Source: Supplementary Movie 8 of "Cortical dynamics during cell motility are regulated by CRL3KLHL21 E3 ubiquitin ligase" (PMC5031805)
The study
The authors work with cultured human cells and ask how microtubules, actin and focal adhesions are coordinated at the cell cortex during cell migration, and whether ubiquitylation of the microtubule plus-end protein EB1 plays a part.

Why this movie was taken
To look at microtubule tips and actin filaments together in living cells of defined shape. U2OS cells were plated on fibronectin-coated crossbow micropatterns. Two cells are shown side by side: left, wild-type GFP-EB1; right, GFP-EB1 K100R (labelled GFP-K100R-EB1), in which lysine 100 is replaced by arginine so that ubiquitin cannot be attached there. According to the matching figure, endogenous EB1 was depleted in both. Green is GFP-EB1 or the mutant; EB1 binds growing microtubule plus ends, seen as comets. Red is actin, stained with SIR-actin dye. Wide-field imaging; the printed clock runs from 0 to 59.60 s, about 0.4 s per frame. Scale bars 5 µm.

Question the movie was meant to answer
How do EB1-marked microtubule tips behave when they meet actin filaments, and does this differ between wild-type and K100R EB1?

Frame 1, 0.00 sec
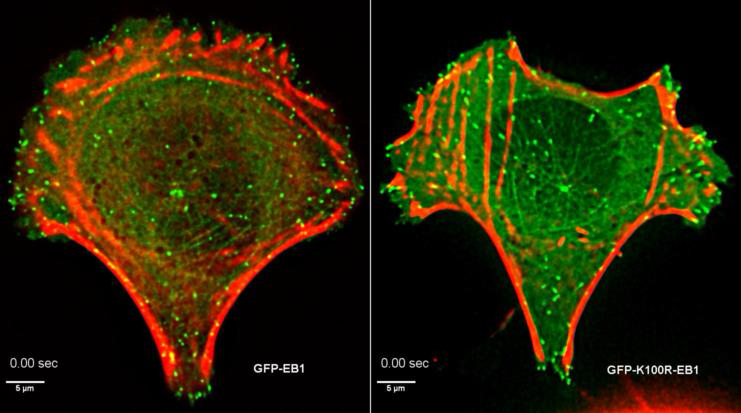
Each cell couples two polymer systems at its cortex. Microtubules grow outward from the centrosome, and EB1 binds their growing plus ends, recruiting partner proteins. Contractile actin bundles anchor at focal adhesions, where fibronectin lets integrins grip. In other migrating cells, actin bundles can guide microtubules toward adhesions, while dense or contractile actin can block or bend them. The movie asks what a tip does on meeting actin, and whether EB1 that cannot be ubiquitylated at K100 changes that.

The wild-type cell has spread into a full crossbow: short radial bundles, probably adhesion-anchored, stud its curved front, a transverse arc lies behind them, and thick fibres span the concave flanks. Many EB1 comets already sit beyond the bundles at the front margin and cluster at the rear tip, so microtubules do reach the edge past the actin.

The K100R cell has an indented front bridged by a tense actin cable, and long parallel stress fibres cross one side. Its comets crowd the protruding corners and rear tip, and some overlap actin. K100R-EB1 also shows more diffuse signal and faint microtubule lattice around a bright centrosome, perhaps reflecting higher expression. One still of one cell each cannot show tip behaviour or attribute the shape difference to the mutation.

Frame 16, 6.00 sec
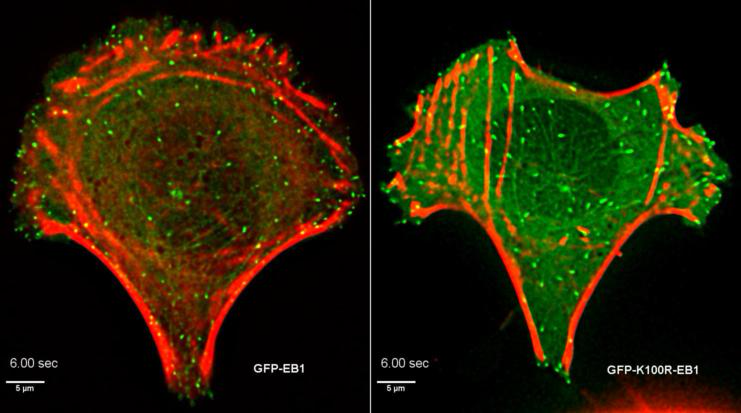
Microtubules are growing through an actin scaffold that barely moves on this timescale. In both cells the stress fibres, flank cables and radial bundles keep their places over 6 s, while the EB1 comets are redistributed. This fits the usual contrast: plus ends add tubulin over seconds, whereas anchored bundles remodel over minutes.

In the K100R cell, comets above the nucleus fan away from the centrosome toward the front and sides, some trailing faint lattice. By 6 s several lie on the inner stress fibre and others near the lateral bundle, so K100R-EB1 clearly still tracks growing ends. The wild-type cell keeps comets at its margin beyond the radial bundles, probably because new tips replace those that stop growing.

Overlap with actin shifts along the fibres, but wide-field projection cannot distinguish contact from passing above or below. Guidance, stalling or a difference between genotypes is therefore not yet established. The dimmer centrosome in the K100R cell may reflect bleaching or focus.

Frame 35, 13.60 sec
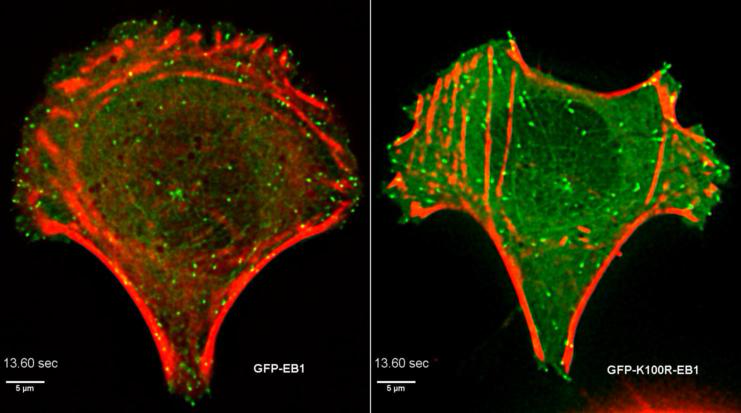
Microtubules keep growing from the centrosome into actin that holds still, and in both cells some tips now move along bundles. A K100R-EB1 comet overlapping the cable across the indented front shifts along its inner side toward the far corner, nearly 3 µm in about 5 s. In the wild-type cell, EB1 comets creep along the flank fibres, some toward the rear tip and some away from it, about 2-3 µm each. Such paths fit guidance by the bundle, through cross-linking or simple steric deflection, but microtubules curving along the cell edge at another height would look similar.

The two cells do differ in growth rate: tracked K100R comets advance at a median of about 0.5 µm/s, wild-type comets at about 0.3 µm/s. With one cell each, EB1 level or cell state could explain this as well as the mutation.

Above the nucleus, other K100R comets advance toward the cable with faint lattice behind them, and some overlap the lateral bundle only transiently. Short comets also appear around both centrosomes, so changes in centrosome brightness may partly reflect new growth, not just bleaching or focus.

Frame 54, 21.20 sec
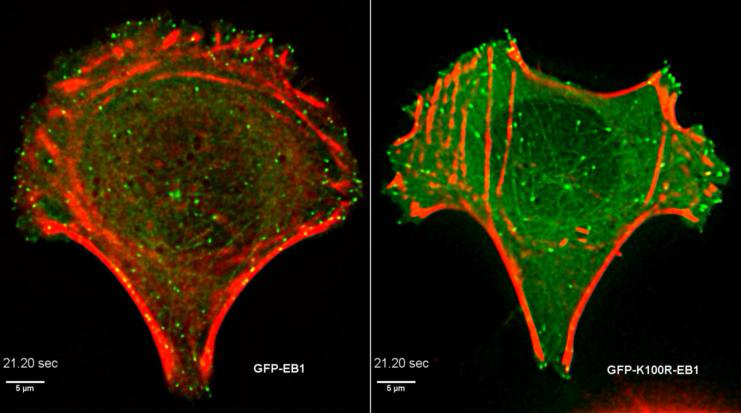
Microtubules continue to grow past or alongside actin bundles rather than stopping at first contact. In the K100R cell, comets regroup at the front corner where the bridging cable and lateral bundle meet, from three or four at about 15 s to about seven by 17 s, several of them beyond the actin. That is no more than the corner held earlier, so it looks like a fluctuation in steady supply. Bundles converging on an adhesive corner could funnel tips there, though the corner's geometry alone could do the same.

Another K100R tip meets the shorter inner stress fibre at a shallow angle around 16 s, keeps growing over it for about 2 µm in 5 s, and slips across to the other side. The fibre neither stops it nor holds it. A few comets also appear at the outer margin of the bridging cable, so that cable is not a complete barrier.

K100R comets also renew around the centrosome and spread over the nucleus, leaving faint lattice that makes the aster easier to see. Wild-type comets still occupy the front margin and travel along the flank fibres, so close association with actin is not unique to the mutant. Faint curved filaments below the wild-type nucleus show that lattice signal is not exclusive to K100R either.

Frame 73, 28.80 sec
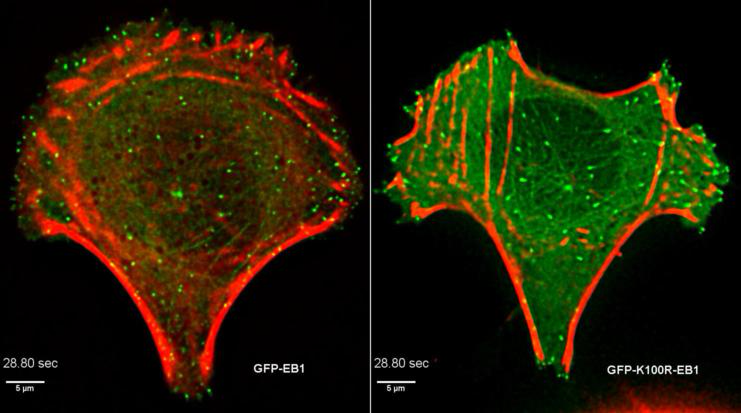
Growing microtubules continue to supply the K100R cell's adhesive corner. Around 27 s, several K100R-EB1 comets advance through the cytoplasm between the nucleus and that corner, and some overlap the lateral bundle by 28.8 s. The group beyond the bundle persists while its individual comets change, which suggests that arriving tips replace those that pause or shrink.

A K100R tip also moves along the shorter inner stress fibre. It closes on the fibre from the nuclear side around 22-23 s, slows briefly, then advances toward the front, about 3 µm in all by 28.8 s. It merges on the way with signals already lingering over the fibre, so a handover between tips is possible. Tracking along actin could explain the run, but so could a microtubule at another height already growing parallel to it. Other tips head for the lateral bundle at a steep angle, so alignment with actin is not their only approach.

Wild-type EB1 comets also turn over at the front margin, side corner and flank fibres. Actin keeps its layout in both cells, so tip turnover does not require visible bundle remodelling. K100R tips still grow faster, but no difference in how tips respond to actin has emerged.

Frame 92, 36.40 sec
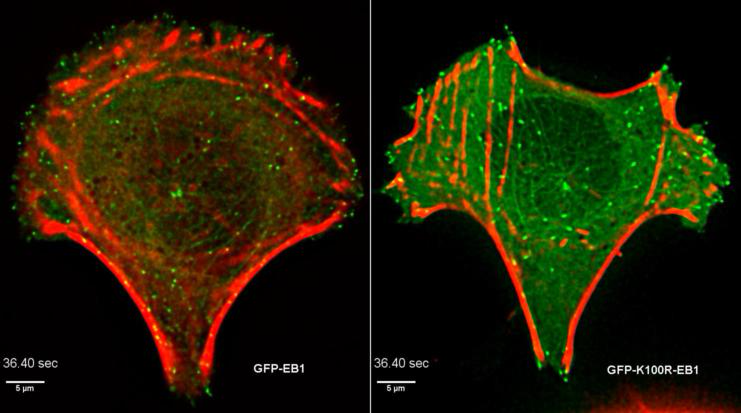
Microtubules in the K100R cell now cross the shorter inner stress fibre and grow into the gap between the two long fibres. One K100R-EB1 comet approaches from the nuclear side at about 29 s, overlaps the fibre around 30-31 s and is in the gap by 32 s, without visibly stopping. Others follow, and by about 35 s a small cluster occupies the front of the gap and persists to 36.4 s. These tips probably pass over or under the fibre, since nothing suggests it yields. The fibre is therefore no barrier to growth, at least in projection.

Other K100R tips reach the front edge of the nucleus, and the lattice behind them makes long microtubules from the centrosome easier to trace. At the lateral bundle, brief overlaps recur at different points, as expected from successive arrivals.

Wild-type comets are strung along both flank fibres, in numbers much like those of earlier seconds, and single tips travel 2-4 µm along them toward the rear tip or away from it. Wild-type microtubules therefore also run parallel to contractile edge bundles. Steric confinement by the concave edge could align them without direct cross-linking to actin. The actin layout holds in both cells, and a genotype difference in the response to actin remains unproven.

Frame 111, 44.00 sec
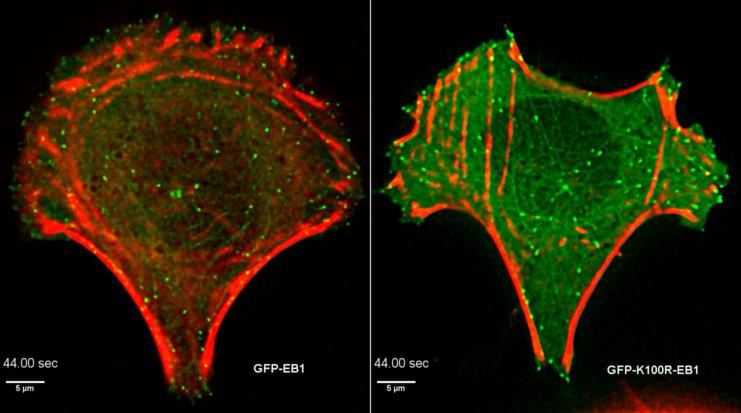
Microtubules keep growing from the K100R cell's centrosome toward its adhesive corner, and their approach to the lateral bundle now looks partly angled and partly curved. From about 38 s, new K100R-EB1 comets leave the centrosome and spread across the nucleus, while others ahead of them cross the cytoplasm toward the corner, some elongated along their path by 40 s. By 44 s a short, hooked K100R-EB1 signal lies just inside the bundle's front end. A tip deflected by actin or by the narrowing corner could bend this way, but two overlapping microtubules could look the same.

The comet cluster in the gap between the inner stress fibres thins to about one comet by 38-40 s, then two or three occupy the space again by 41-44 s. Individual tips move on or stop growing, but the gap keeps being supplied.

Wild-type comets still turn over at the front margin and keep running along the flank fibres in similar numbers, so that alignment is a continuing feature of the concave edges. Actin holds its layout in both cells. Faster growth remains the only clear difference in the K100R cell, and tips in both cells meet actin in similar ways.

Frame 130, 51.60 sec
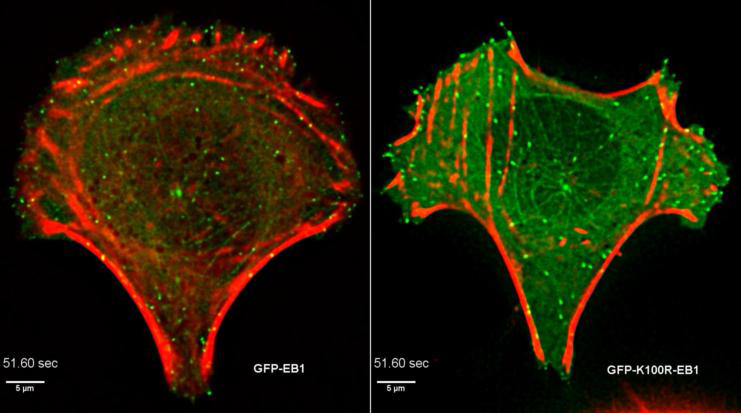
Microtubules are still growing up to, along and across the actin in the K100R cell, and one tip can be followed toward the front. A K100R-EB1 comet near the front of the nucleus advances almost 4 µm toward the bridging cable from about 44 to 50 s, with a long, nearly straight lattice track behind it. It runs beside the shorter inner stress fibre without clearly joining it, so its direction probably reflects its existing course from the centrosome as much as any guidance by actin.

Other K100R tips respond differently to that same fibre. One overlapping its front half creeps about 1 µm along it from 49 s, while another crosses its rear part from the nuclear side by about 51 s. The gap between the two fibres stays supplied, with up to four comets in its front part at 48 s and about three at 51.6 s. The hooked signal beside the lateral bundle does not persist, so it offers no evidence of lasting deflection.

Wild-type comets also turn over at the margin, flanks and rear, and one runs several micrometres along a flank fibre, while actin stays in place in both cells. K100R growth remains faster, about 0.4 against 0.3 µm/s, but no consistent difference in meeting actin is apparent.

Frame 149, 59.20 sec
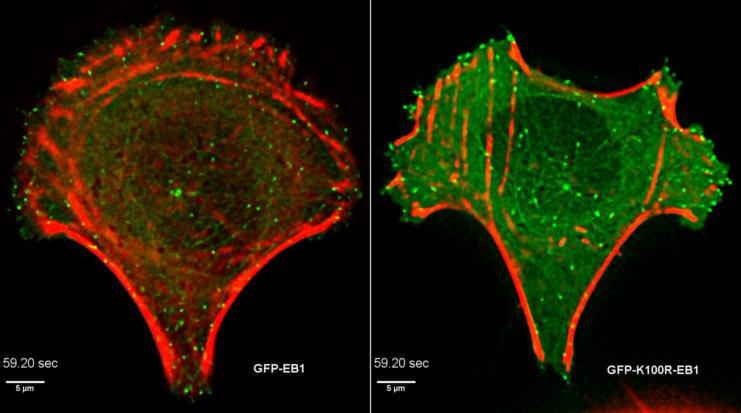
The K100R cell's centrosome is still launching microtubules. By 58 s many short K100R-EB1 comets surround it, and by 59.2 s more lie over the nucleus and toward the cell's rear. Other tips reach the front of the nucleus, near the bridging cable, from about 55 s. The group at the front of the gap between the inner stress fibres mostly clears after about 54 s. On the shorter fibre, one K100R tip arrives from the nuclear side at about 55 s and then moves steadily along it toward the front, nearly 2 µm in 4 s. This is a single growing end following the fibre's line at normal speed, whether bound to actin or simply parallel to it.

Wild-type comets also turn over at the margin and around the centrosome, continue along the flank fibres, and several occupy the rear tip at the end. Actin barely moves in either cell.

Over this minute, then, tips grow beside, along, across and beyond actin in both cells, with no single response to meeting it. At the speeds seen, about 0.5 µm/s in the K100R cell and 0.3 µm/s in the wild-type, growing the roughly 20 µm from centrosome to margin takes about 40 s or a minute, so few complete journeys were sampled. Whether K100R alters guidance needs tracking in many cells.

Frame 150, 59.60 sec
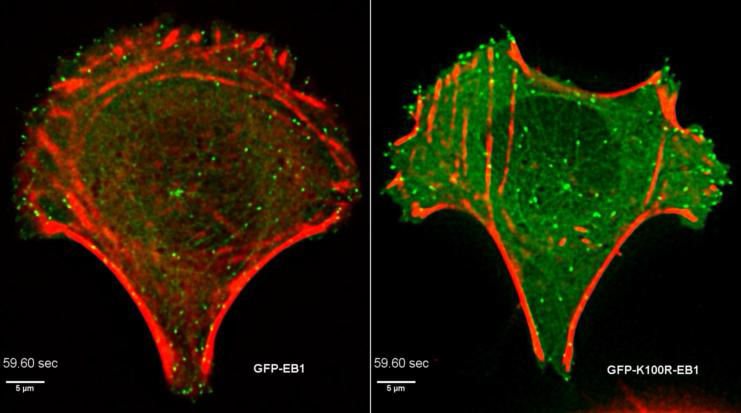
Microtubule growth shows almost no progress here, because only 0.4 s passes. At the rates measured in these cells, a tip adds about 0.2 µm with K100R-EB1 and just over 0.1 µm with wild-type EB1, close to the limit of what these frames resolve. Consistent with this, most K100R-EB1 comets keep their places around the centrosome and against the actin. A few over the nucleus lie very slightly farther from the centrosome toward the front, the direction expected for outgrowth but too small a shift to measure from two frames. The tip on the front part of the shorter inner stress fibre is still there, a little nearer the fibre's front end, so its run along the actin continues. Small spots that brighten or fade on the longer fibre and by the bridging cable could be tips changing focus, so they are not evidence of new contacts.

The wild-type comets and the actin in both cells are likewise essentially unchanged. The movie therefore ends with faster growth in the K100R cell but without a visible genotype difference in how tips meet actin.

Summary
Microtubules renew rapidly inside an actin scaffold that remodels much more slowly. Their plus ends grow from the centrosome and bind EB1, while contractile bundles, probably adhesion-anchored, hold the cell's shape. At 0 s the wild-type cell has a curved front with radial bundles and an arc, and the K100R cell an indented front with a bridging cable and long parallel stress fibres. Comets already reach the margins of both.

Over the minute, comets turn over around the centrosome, at the edges and at the rear tip, while the main bundles stay put. Tracked K100R comets grow at a median of about 0.48 µm/s, wild-type comets at about 0.32 µm/s. In the K100R cell, one comet moves nearly 3 µm along the bridging cable between 6 and 11 s. Single tips run 2-3 µm along the shorter inner fibre (for example at about 22-29 s and 55-60 s), and others cross it, as at 30-32 s. The gap between the inner fibres holds a few comets for most of the movie, fewest at about 22-32 s and after 54 s. Wild-type comets run along both flank fibres throughout, toward the rear tip or away from it. Both cells are still launching microtubules at the end.

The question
The movie answers the first part in outline. Tips in both cells are found beside, along, over and beyond actin, so actin neither excludes them nor imposes one response. Tips overlapping actin grow only about 10% slower than tips elsewhere. Along the K100R cell's shorter inner fibre, runs are no more frequent than along imaginary parallel lines 1-2 µm to either side, and crossings are about as common. Much of the alignment there therefore probably reflects the direction of the aster rather than guidance by actin. Wild-type flank runs fit guidance or confinement by the concave edge, and wide-field overlap does not prove contact.

Whether K100R changes the response to actin is not answered. I saw no consistent difference in it, but with one cell each, differing in shape, actin layout and EB1 signal, a real one could be missed.

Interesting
First, K100R-EB1 shows lattice more clearly than wild-type EB1, especially at 36.4 and 51.6 s. Higher expression is the simplest reason; altered binding or turnover is possible. The contrast is visible, its cause uncertain. Matching GFP levels and measuring tip-to-lattice ratios and FRAP would separate these.

Second, K100R tips keep occupying adhesive corners, as wild-type tips do the rear tip. The K100R front corner beside the lateral bundle holds about three to nine comets throughout, without lasting build-up. Converging bundles might funnel them, or corners might capture plus ends and prolong their stay. I am confident of the occupancy, not of capture. Tracking dwell times with a paxillin marker in TIRF, on patterns with different corner angles, would test it.

Third, microtubules grow about one and a half times faster in the K100R cell, and growth slows somewhat in both over the minute. I am confident of the difference between these two cells, not that the mutation causes it: in another movie of the study, on the same pattern without actin dye, the wild-type control cell was the faster. Cell-to-cell variation, EB1 level, temperature or light exposure could all contribute. Tracking many cells at matched expression, with shorter exposure as a control, would decide.

